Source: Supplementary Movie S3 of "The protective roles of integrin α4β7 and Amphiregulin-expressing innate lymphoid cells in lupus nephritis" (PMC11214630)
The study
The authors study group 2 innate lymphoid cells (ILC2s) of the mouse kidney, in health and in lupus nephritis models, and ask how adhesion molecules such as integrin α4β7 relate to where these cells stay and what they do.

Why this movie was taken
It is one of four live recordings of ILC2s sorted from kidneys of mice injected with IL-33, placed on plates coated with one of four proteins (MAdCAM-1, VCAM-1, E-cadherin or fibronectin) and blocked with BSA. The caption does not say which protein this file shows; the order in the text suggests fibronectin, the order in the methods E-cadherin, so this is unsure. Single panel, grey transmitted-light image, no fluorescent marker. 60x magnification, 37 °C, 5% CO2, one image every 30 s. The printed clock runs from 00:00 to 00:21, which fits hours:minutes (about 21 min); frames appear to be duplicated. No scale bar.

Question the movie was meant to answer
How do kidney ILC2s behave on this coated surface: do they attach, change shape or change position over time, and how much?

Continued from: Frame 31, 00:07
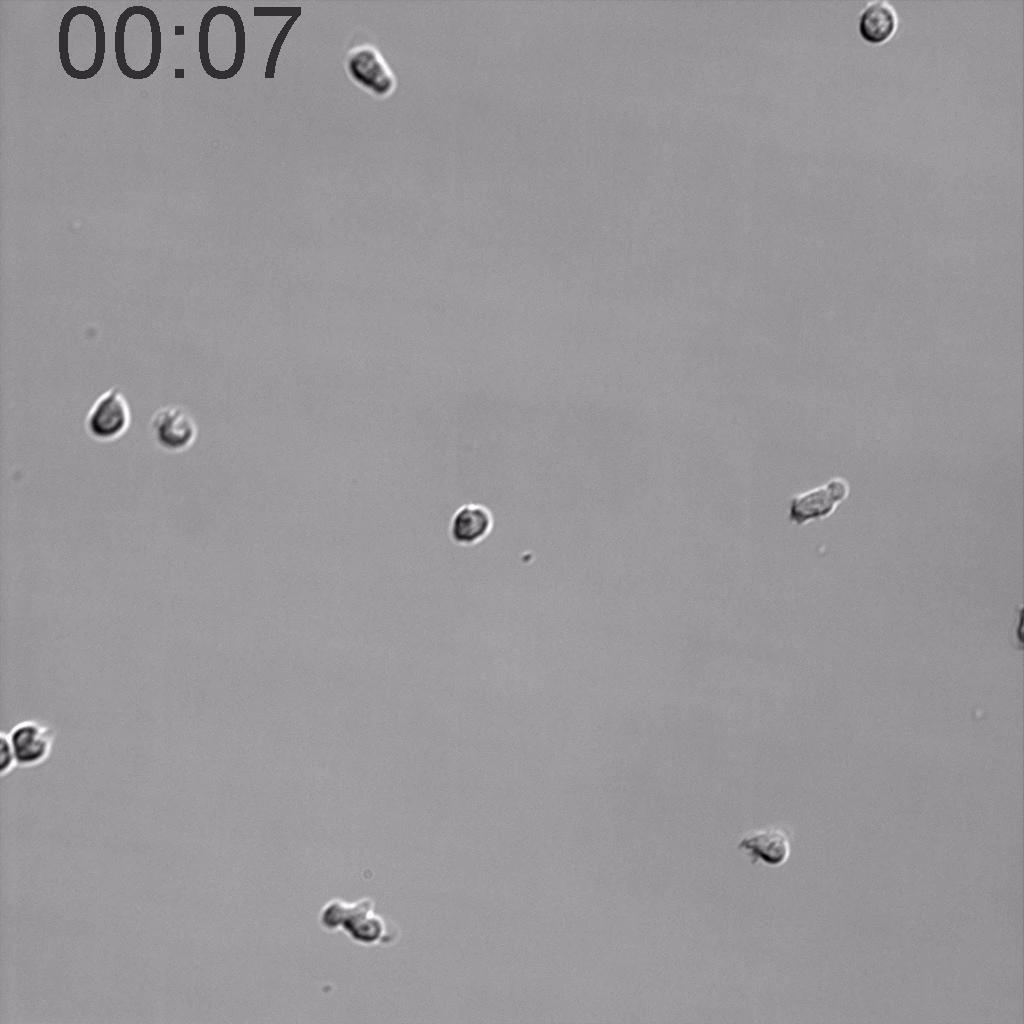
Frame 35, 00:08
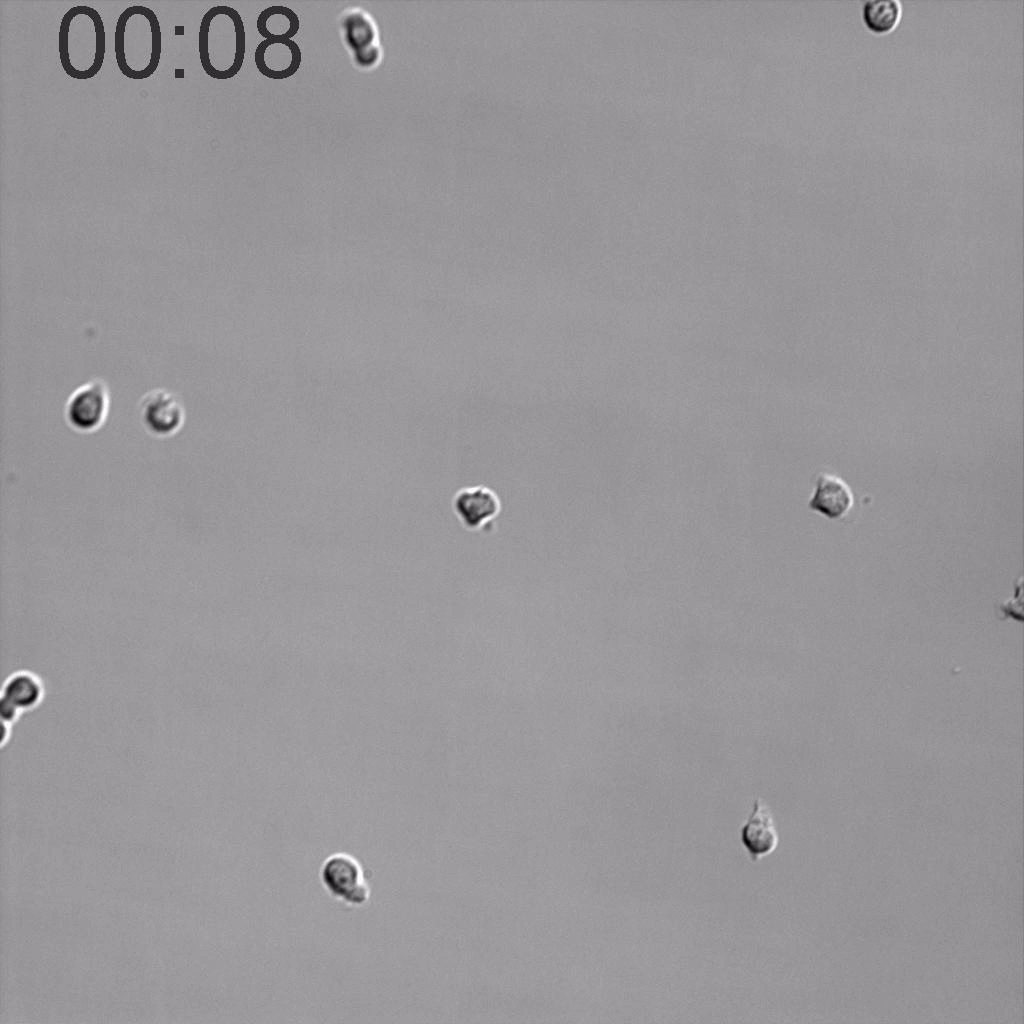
The upper cell of the pair now shows the clearest sequence suggesting active movement, while the cell I thought was crawling has stalled. The paired cell first put out a faint spiky fringe on the side facing the drift. Its round body then advanced over a diameter, faster in the second half of the minute, and trailed a narrow-necked lobe still touching its partner. Actin protrusion followed by rear contraction would explain this, with the contact acting as an anchor, though flow runs the same way.

The presumed crawler absorbed its rear knob within one image while a short ragged foot stayed at the old front. Its body compacted around its own centre instead of being carried forward, then became angular and edged back. Rear contraction without advance suggests the front was poorly anchored, so its crawling was a brief burst at most.

Polarity elsewhere mostly turns over. The lower right cell lost its side-pointing taper, rounded, and formed another about a quarter turn away. The lowest cell gathered its constricted lobes into an oval with one trailing bud while advancing about a diameter. The cell farthest downstream is an exception: it kept its necked lobe behind while advancing nearly a diameter with the drift. Most others shifted under one diameter, without spreading stably.

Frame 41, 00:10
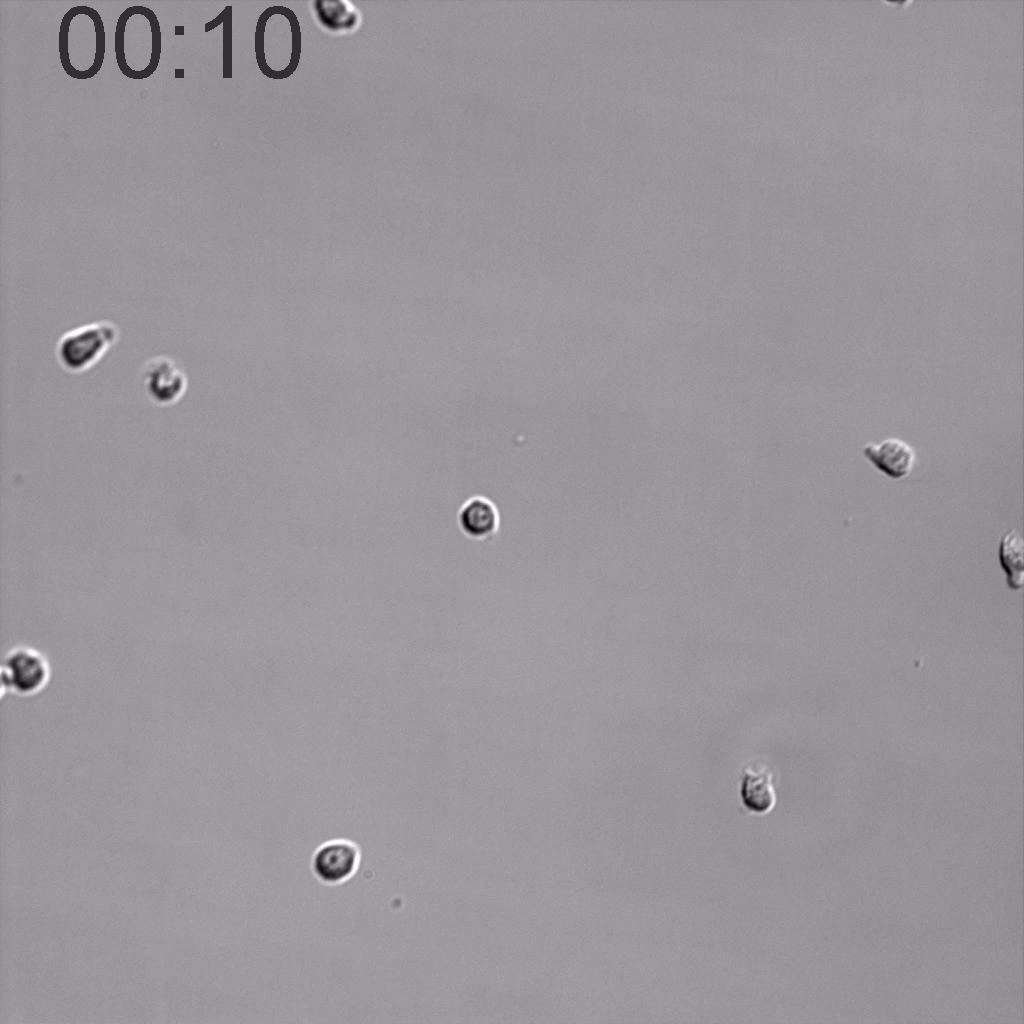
The ILC2s still make and erase protrusions without settling, but the right-hand cell, which I called a brief burst, has moved off again, so its motility is better described as intermittent. It went about 1.5 diameters across the drift, back the way it had come, with its polarity reversed: the angular body drew into a rounded front, and a narrow, knobbed rear, probably a contracted uropod, now marks its former front side. No other cell in full view moved that way, which carriage explains poorly. Its last step followed the drift with the knob to one side, so flow still contributes.

The central cell withdrew a bud and became spherical while barely moving, slightly against the drift. Rounding therefore need not release a cell; it may be held by a small adhesive patch, though local flow could be weak. By contrast, the left cell travelled about 1.5 diameters, roughly twice as far as its round neighbour, much of it while round itself. Looser attachment explains that best; its knobbed lobe appeared only at the end.

The lower right cell lost its taper and gained a ragged leading edge. The paired cell slowed and stayed round, weakening the case that it was crawling.

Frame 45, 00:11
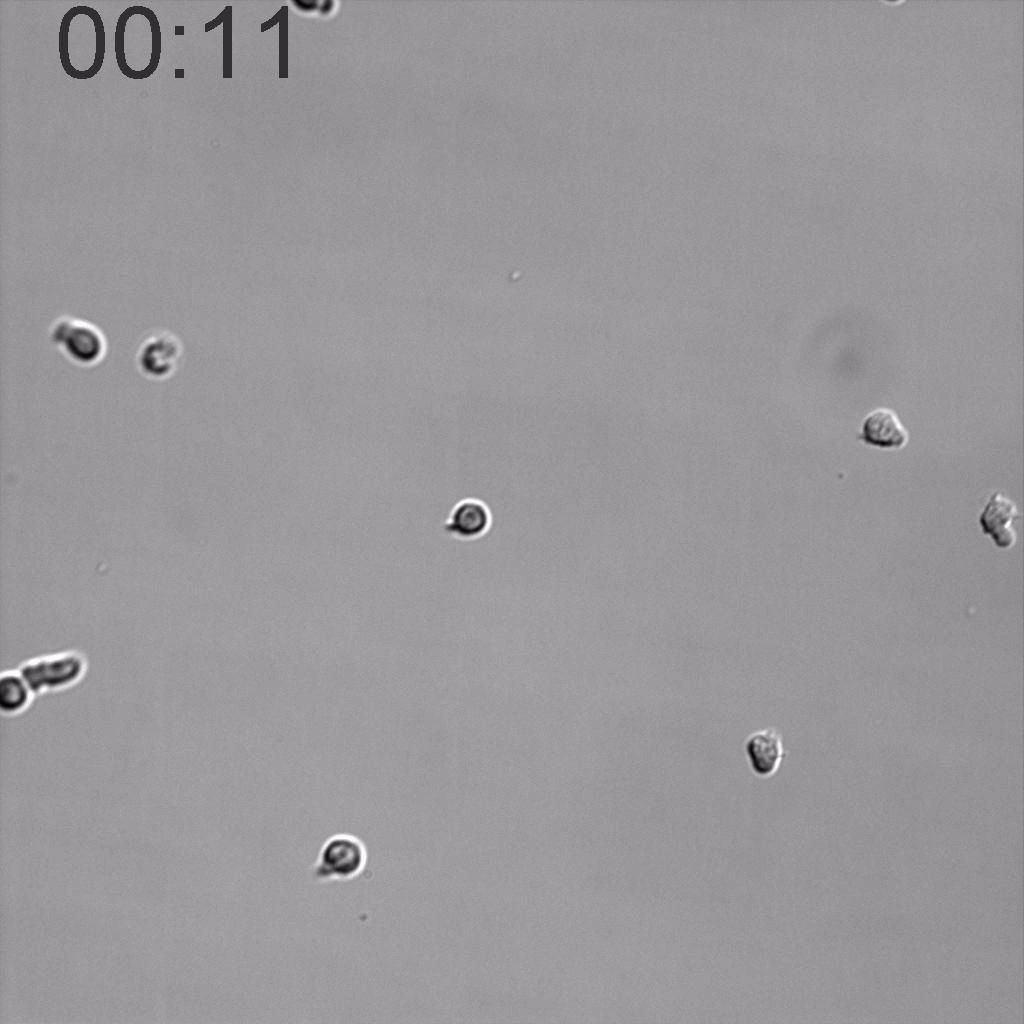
The ILC2s appear to hold and release the surface from minute to minute, and the pair again shows real force-producing activity. The paired cell changed from round to oval on a narrow neck, then to a rod nearly two diameters long, its body shifting sideways away from its partner. The round cell now in view at the contact is probably that partner, brought back by tugging or rotation of the pair. This partly revives the towing idea, because the shared drift does not run sideways.

The left cell, loosely attached in my last note, barely moved while it swapped its knob for a lobe on another side, whereas its round neighbour drifted over half a diameter. The central and lowest cells also stayed put, each growing a short spike, while one free particle travelled about four diameters. Far-defocused suspended bodies swept past, apparently some ten diameters in 30 s, so fluid runs much faster above the plate than at it. Weak anchorage probably holds these cells, though height matters.

The right-hand cell reversed its knob as it shifted with the drift, so that uropod was not stable. A newcomer with its own knob, trailing along the drift, has come fully into view near it. The lower right cell advanced about a diameter, again with a ragged leading edge and tapered rear, possible crawling.

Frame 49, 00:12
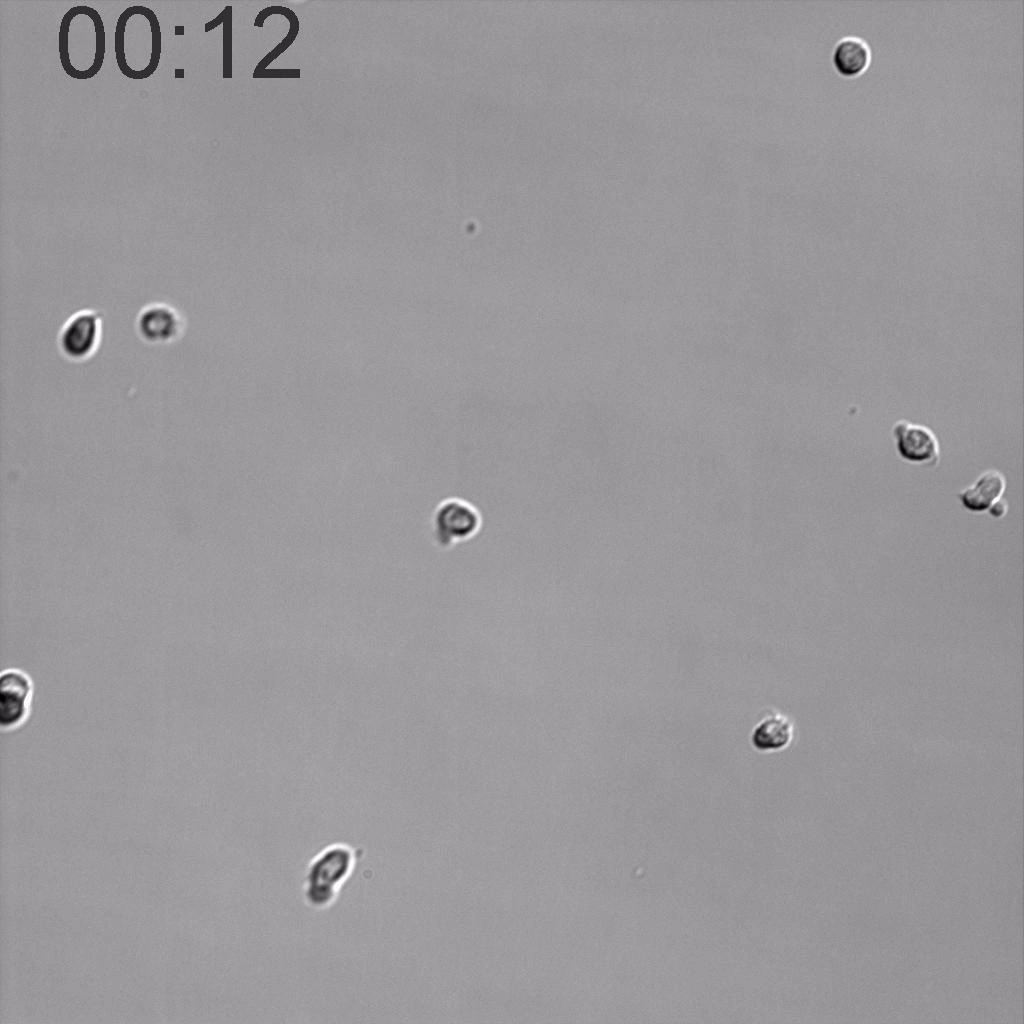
A few ILC2s now show displacement that the shared drift cannot explain. The right-hand cell moved nearly a diameter sideways and slightly against the drift, mostly in the second half of the minute, while an adjacent particle followed the drift. It first became angular, then carried a small rear knob and a faint leading rim, suggesting protrusion with rear contraction. The newcomer approached it, with its own knob still at the rear on a narrower neck. This makes a uropod plausible in that cell, although its movement is mostly with the drift.

The paired rod collapsed back toward its partner within 30 s; now their outlines appear to overlap at the edge of view. Retraction toward an anchored contact fits better than towing.

The lowest cell stretched and shifted slightly against the drift. The left and central cells reshaped almost in place, so polarity still need not produce travel. A defocused cell, probably one of the suspended bodies, travelled about six diameters in 30 s, then slowed to about 1.5 as it settled into focus, round and not visibly spread.

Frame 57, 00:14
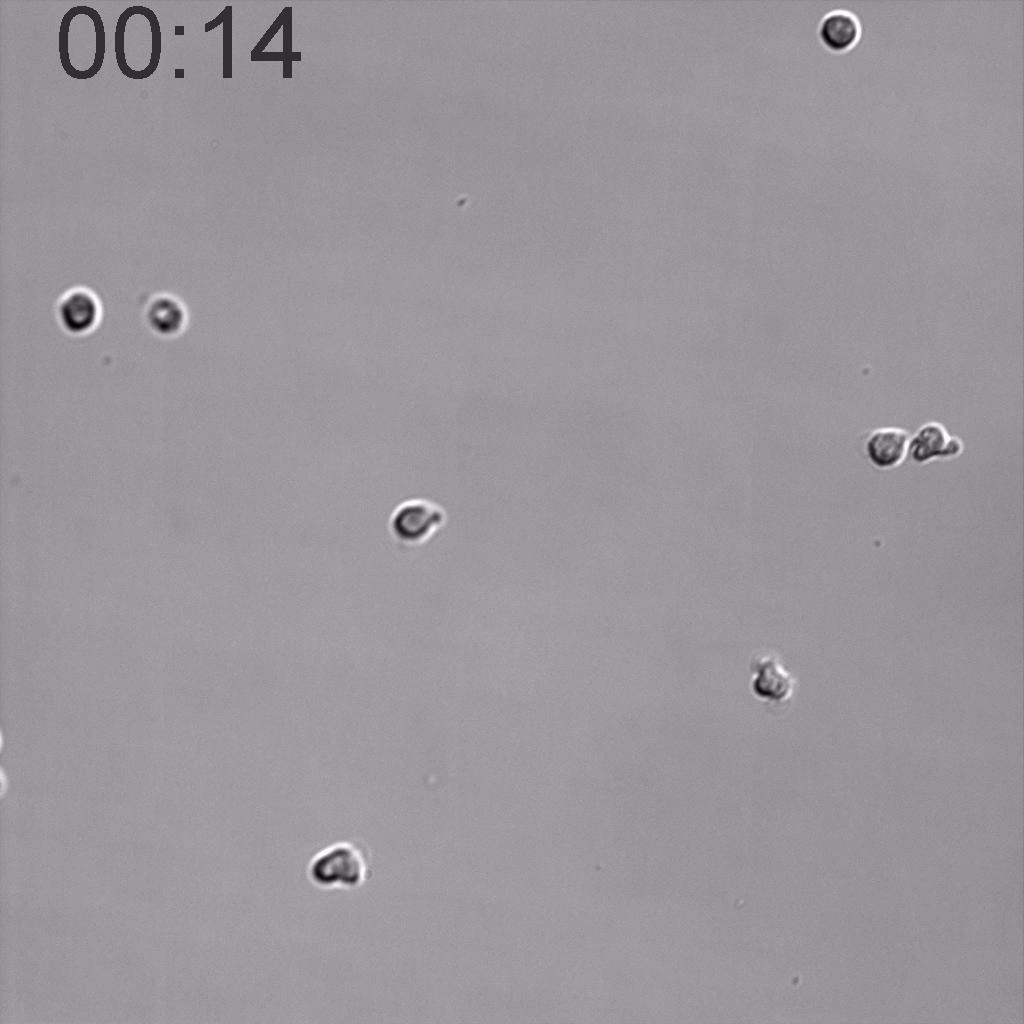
Three ILC2s now combine sideways travel with a rear knob or directed reshaping, the strongest evidence yet of short crawling episodes. The central cell, which until now reshaped almost in place, moved about a diameter across the drift, while its rear bud became a necked knob, probably a contracted uropod. The knobbed newcomer on the right went nearly two diameters, partly with the drift, with a knob or ragged tail behind for most of the interval, so I now trust that polarity more. It caught up with the right-hand cell, which moved sideways too, and they now appear to touch; this may be chance. Nearby particles followed the drift or wandered with no common sideways direction, which weakens a local current as the explanation.

The left cell stretched into a rod along the drift, then rounded up farther forward, consistent with extension and contraction but also with flow. The lowest cell reshaped in place, as did the recently landed cell after a last short drift; it stays round. The lower right cell advanced over a diameter with the drift without a stable front. The original pair nearly left view against the drift, which passive carriage does not explain well.

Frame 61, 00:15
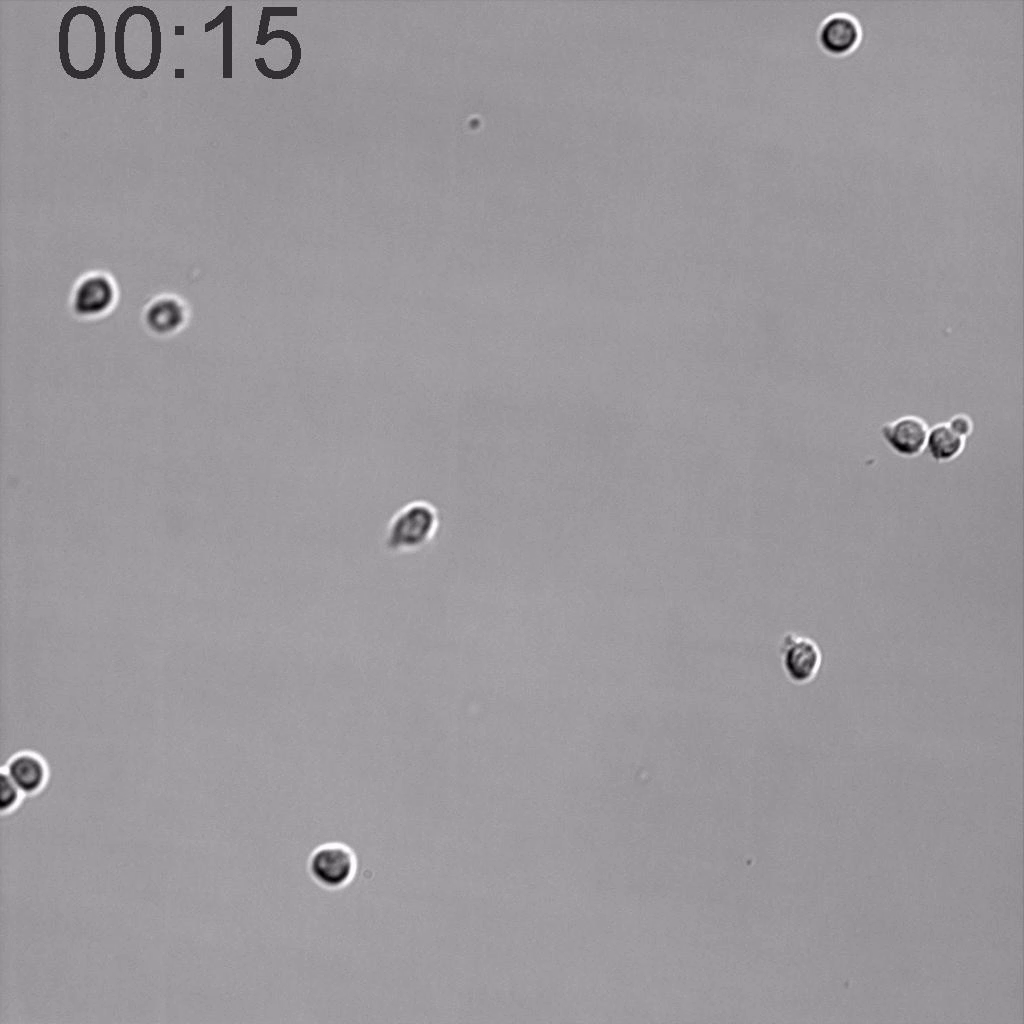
Sideways movement in these ILC2s now proves reversible, and fluid may explain part of it. The touching right-hand cells shifted a third to half a diameter back the way they had come. They separated briefly and met again, so any contact is weak or re-forming. The newcomer's knob swung round it and became a rounded bud on a narrow neck, no longer trailing; I was wrong to trust that uropod polarity. Its partner's knob first faced it, but a taper then formed on the far side.

The left and lower right cells, the original pair and some particles shared a similar sideways component, consistent with a changing current. The pair again moved slightly against the main drift, so tugging or crawling may contribute.

Four other cells stayed almost in place, suggesting different degrees of anchorage. Among them, the central cell absorbed its knob and grew a taper nearly opposite, while the lowest drew its lobes into a small bud, then rounded up: strong cortical remodelling without net travel.

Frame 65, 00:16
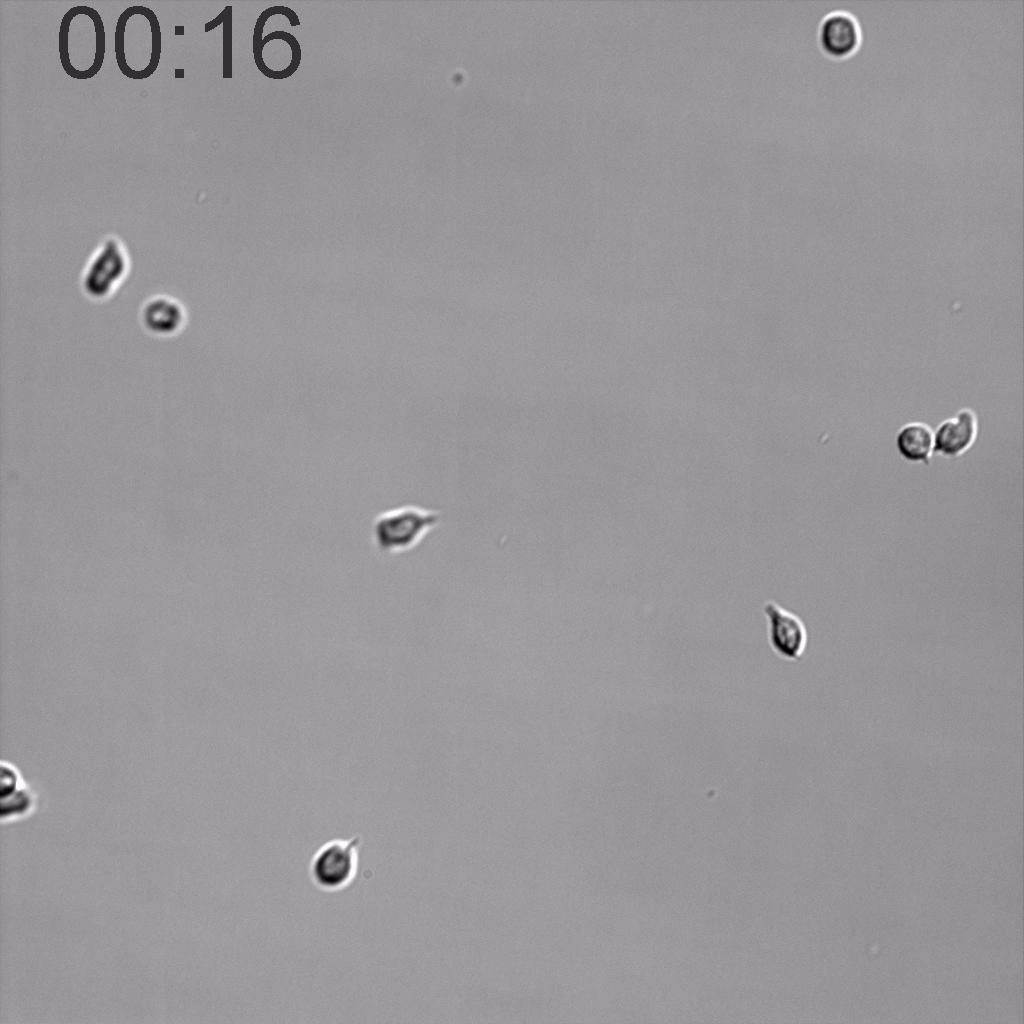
The ILC2s mostly rearrange their cortex around held bodies. The central cell reversed its polarity in a minute: it absorbed its taper and became round with a fine spike on the opposite side, then elongated into a broad end and a thin tail. Its body shifted only about a third of a diameter, toward the broad end and across the drift, while a particle passing nearby went the other way sideways. A retraction fibre or adhesive tether would explain the tail, so a brief crawling step is possible. The lowest cell grew a similar spike without moving.

In the original pair, one cell slid out of view as its partner stretched into view with a faint fringe, mostly in the second half. Opposite movements implicate active force or pair rotation rather than simple flow.

The left and lower right cells advanced about 0.7 diameter with the drift, each narrowing to a leading point, but a particle moved about two diameters that way, so carriage remains likely. The bud of the newcomer on the right broadened back into its body, arguing against a fixed uropod.

